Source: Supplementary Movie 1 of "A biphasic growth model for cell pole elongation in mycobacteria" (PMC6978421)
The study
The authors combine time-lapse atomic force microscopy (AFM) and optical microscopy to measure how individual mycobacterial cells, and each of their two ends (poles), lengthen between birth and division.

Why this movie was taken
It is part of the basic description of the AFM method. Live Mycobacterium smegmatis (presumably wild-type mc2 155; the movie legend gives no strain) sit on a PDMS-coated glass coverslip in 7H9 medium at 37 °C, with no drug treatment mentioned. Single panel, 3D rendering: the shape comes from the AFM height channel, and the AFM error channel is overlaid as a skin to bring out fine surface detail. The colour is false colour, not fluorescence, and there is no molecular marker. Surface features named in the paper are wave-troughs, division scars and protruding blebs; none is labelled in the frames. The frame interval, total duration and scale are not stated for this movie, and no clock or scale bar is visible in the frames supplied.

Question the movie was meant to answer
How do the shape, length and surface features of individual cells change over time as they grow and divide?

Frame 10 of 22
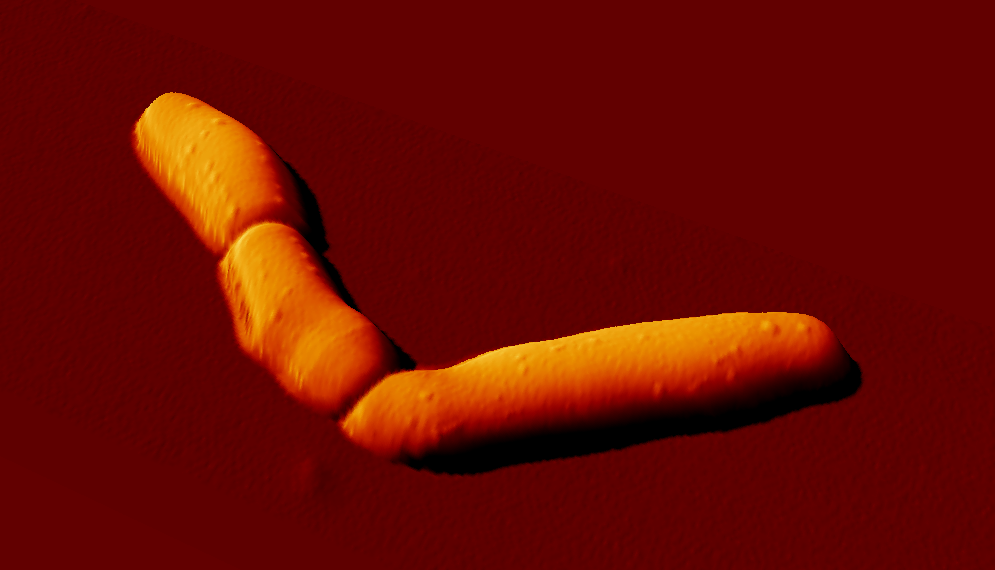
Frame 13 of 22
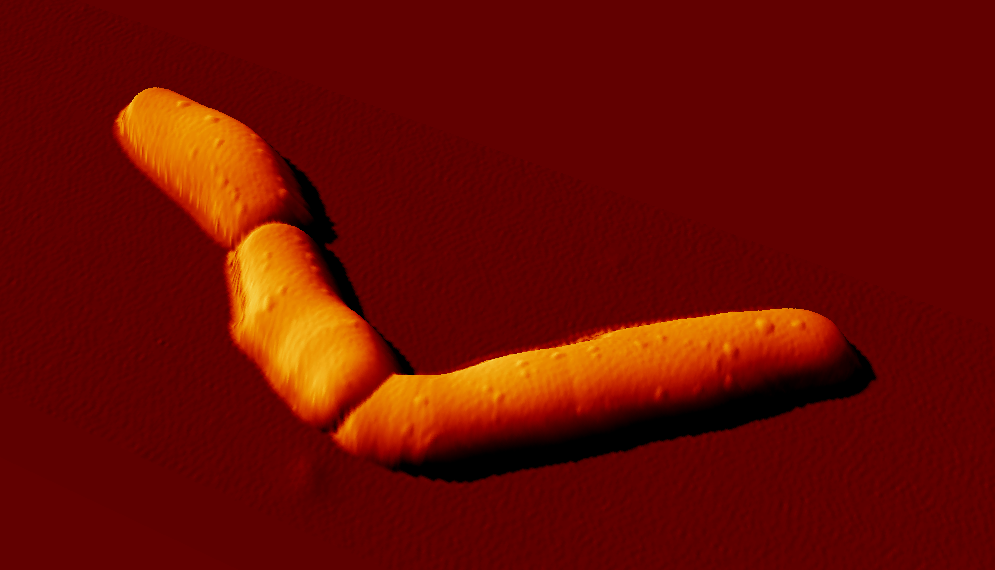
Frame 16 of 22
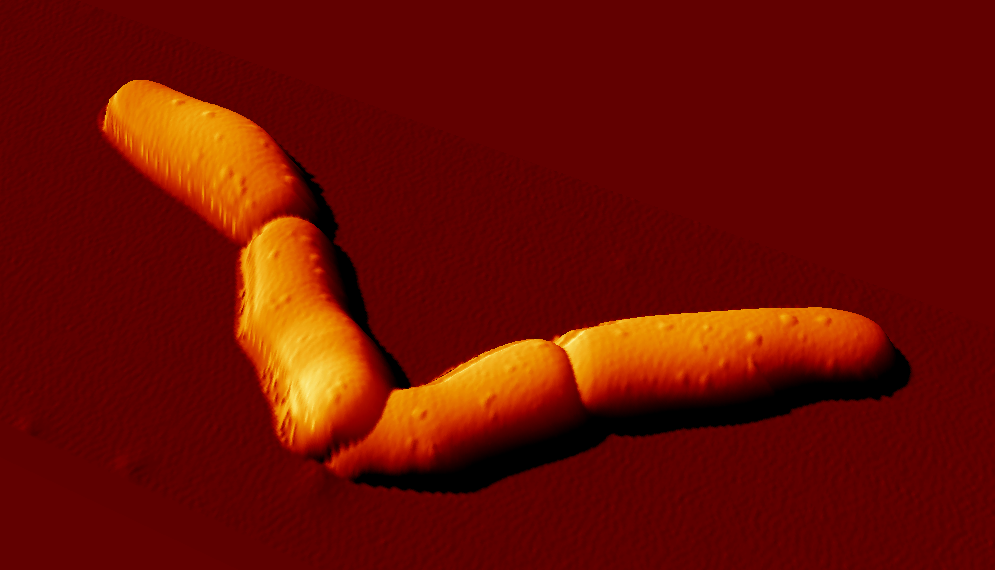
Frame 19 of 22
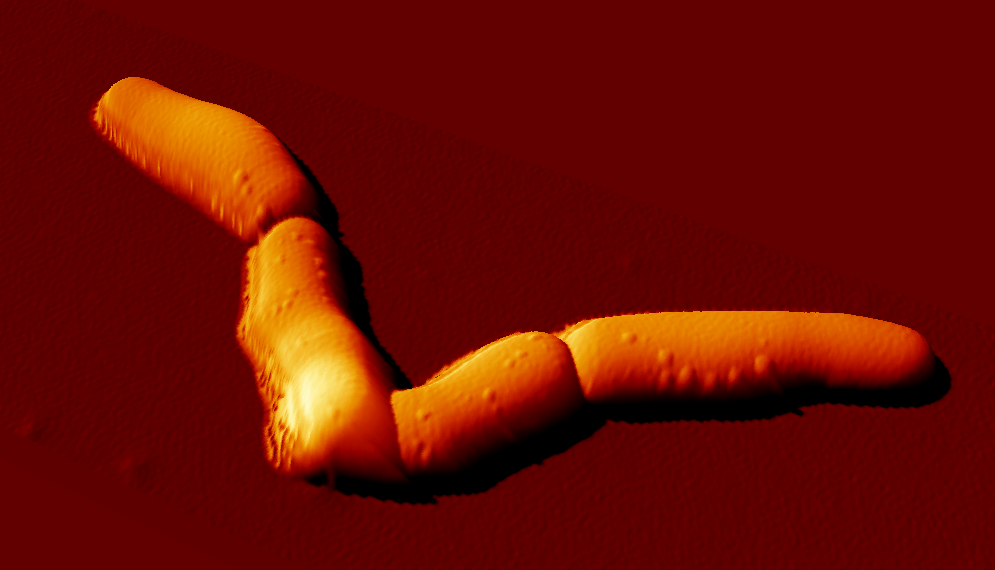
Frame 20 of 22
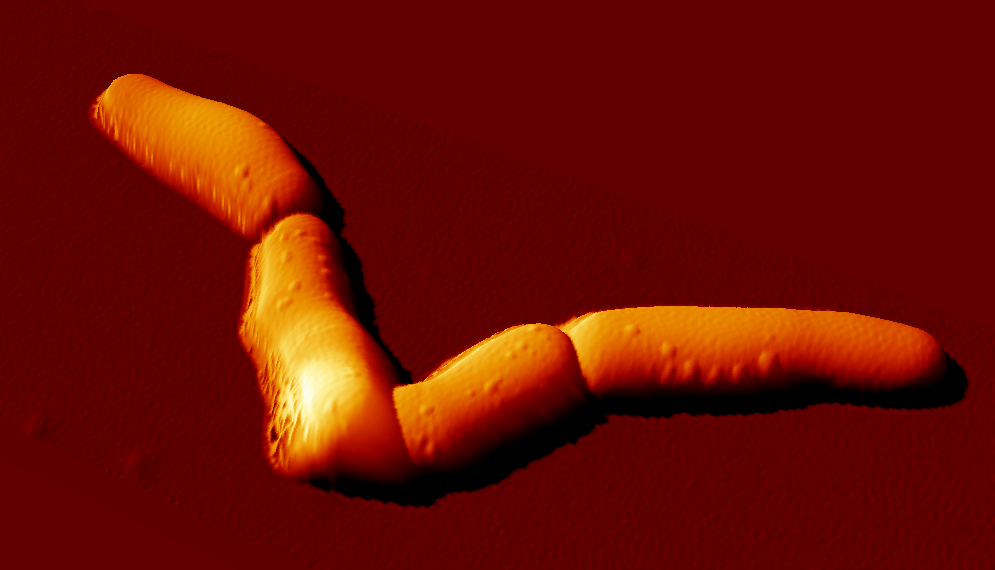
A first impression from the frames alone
A confined daughter rises progressively off the surface and rides over its neighbour. Seen: the end of this cell at the old junction stands higher in each scan and is the highest part of the chain by frame 20. Its peak lies behind the end, at the elbow, rather than at the extreme tip, and its edge hides the neighbour's end. The lift starts before the neighbour divides at frames 14-15. Established: mycobacteria grow at poles, and growth confined by adhesion can build compressive force. Inference: this may be early out-of-plane buckling of a four-cell chain, a possible first step from a flat row to stacked growth. Swelling, rolling or wedging by the neighbour are alternatives.

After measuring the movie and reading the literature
Growing cell end climbs over its neighbour
In one chain of mycobacteria, the end of one daughter cell facing the next cell appears to rise over about an hour and hides its neighbour's tip, although a microscope that sees only the top surface cannot show whether it has left the glass.

Two cells lie end to end in a bent row. The left one divides at frame 8, the right one between 14 and 15. At the old junction the left cell's inner daughter seems to climb. This is one event, in one AFM movie, with no calibrated height, underside view or force measurement.

The change of shape is real. From frame 12 to 20 the elbow brightens at every scan (393 to 727), while the outer left cell and most of the right chain stay level. Brightness mixes height and slope, so shape matters more: the elbow widens from 100 to 135 px, against 105 to 113 px at mid-cell, and the neighbour surface beside a fixed bleb shrinks from 66 to 33 px. Frames 21-22 are copies.

The timing needs care. Brightening begins at frame 13, before the neighbour divides, but covering does not: the visible neighbour is 70 to 66 px over frames 10-14 and falls to 45 px at the division scan. The paper reports a snap of about 100 nm at division. The division may thus have pushed the two ends past each other, though covering goes on for five more scans.

The cause is inferred. The riser's end moves from 24 to about 80-90 px beyond its distal bleb, while blebs facing across the junction separate by only 13 px. That fits a pole lengthening against bodies that give way little, at a speed of the order of the paper's fast phase. However, the distal bleb jumps between frames 16 and 17 and may not be one object, and the smooth face in frames 18-20 is probably AFM tip flank, so the length gain is uncertain. Whether the riser mounts the neighbour or the neighbour slides beneath cannot be told. 'Rides over' is a fair description of the top surface; 'lifts off' and 'buckles' are untested.

The paper displays related events without discussing them as far as I read: Fig. 4a shows facing poles bypassing with partial overlap in what seems another family, and in 2 of 2 optical movies facing poles pass each other in projection. In other rod bacteria, growth against adhesion is known to cause buckling, repositioning and second layers. What is left is one well-resolved mycobacterial example at a small cell number. Raw height profiles and membrane-labelled confocal stacks of many junctions would separate overriding, wedging and division push.

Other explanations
1. Neighbour's division pushes its end against or under the riser. For: 66 to 45 px step at f14-f15; the paper reports an axial snap of about 100 nm; both facing blebs shift left about 12-14 px at that scan. Against: brightness rises from f13, and covering continues for five more scans; the neighbour's bleb scatters by similar amounts between other scans. Likely a contributor; about 0.15 as the main cause.
2. Neighbour's pole grows beneath and lifts the riser. For: the bright peak stays fixed on the riser near where the neighbour's end should be. Against: the riser's end seems to lengthen. Not separable here; counted within the overlap explanation, roughly 0.2 of it.
3. Out-of-plane (Euler) buckling. For: peak behind the tip; bleb spacing inside the riser shortens in projection at f15-16 (122 to 108 px), as a tilt would give. Against: that dip recovers at f17 and may be a bleb mix-up; the end crosses its neighbour. No force measured. About 0.1.
4. Local swelling. For: elbow widening. Against: mid-cell steady; swelling alone does not readily hide the neighbour. About 0.05.
5. Rolling of a bent cell. For: left edge moves -36 to -79 px at the elbow. Against: other blebs stay on top. About 0.05.
6. Scan or rendering artefact, including the AFM tip moving a loose end. Other cells stay steady, but there is no unscanned control. About 0.05; tip shape certainly affects the overlap length.

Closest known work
Nearest: PMC5856753 (opened): E. coli and P. aeruginosa; stronger old-pole adhesion makes sisters elongate toward each other, favouring buckling and repositioning, and adhesion strength sets second-layer onset; it also cites colonies at solid-liquid interfaces becoming 3D after very few divisions. Left as new: one example in a pole-growing mycobacterium, seen as surface topography.
PMC6978421 (source, opened): same cells and continued pole growth against contact; no discussion found of vertical displacement.
PMC3498271 (opened): E. coli O157 cells at a colony centre pushed into a second layer; much larger cell number.
PMC8599862 (opened): Vibrio cholerae; growth pressure overcomes adhesion and cells rotate off the surface.
PMC10776010 and PMC12568390: abstract openings only (not opened); mycobacterial AFM and surface spreading.

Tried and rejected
Global display scaling: other cells stay steady. Duplicate frames 21-22 excluded. Separating height colour from slope: not possible. Taking the hidden end as wholly covered by cell body: dropped because of the tip-flank face. My earlier statement that the neighbour's division is not the trigger: withdrawn, since covering starts at that division. Strict immobility of the riser's distal bleb: weakened by the f16-f17 jump. Control that behaved as expected: the riser's other, new pole stays 83-99 px from the proximal bleb, with a slight late increase. Movies 2-3 as height controls: no vertical information. Fig. 4a as the same family: shapes differ, not adopted.

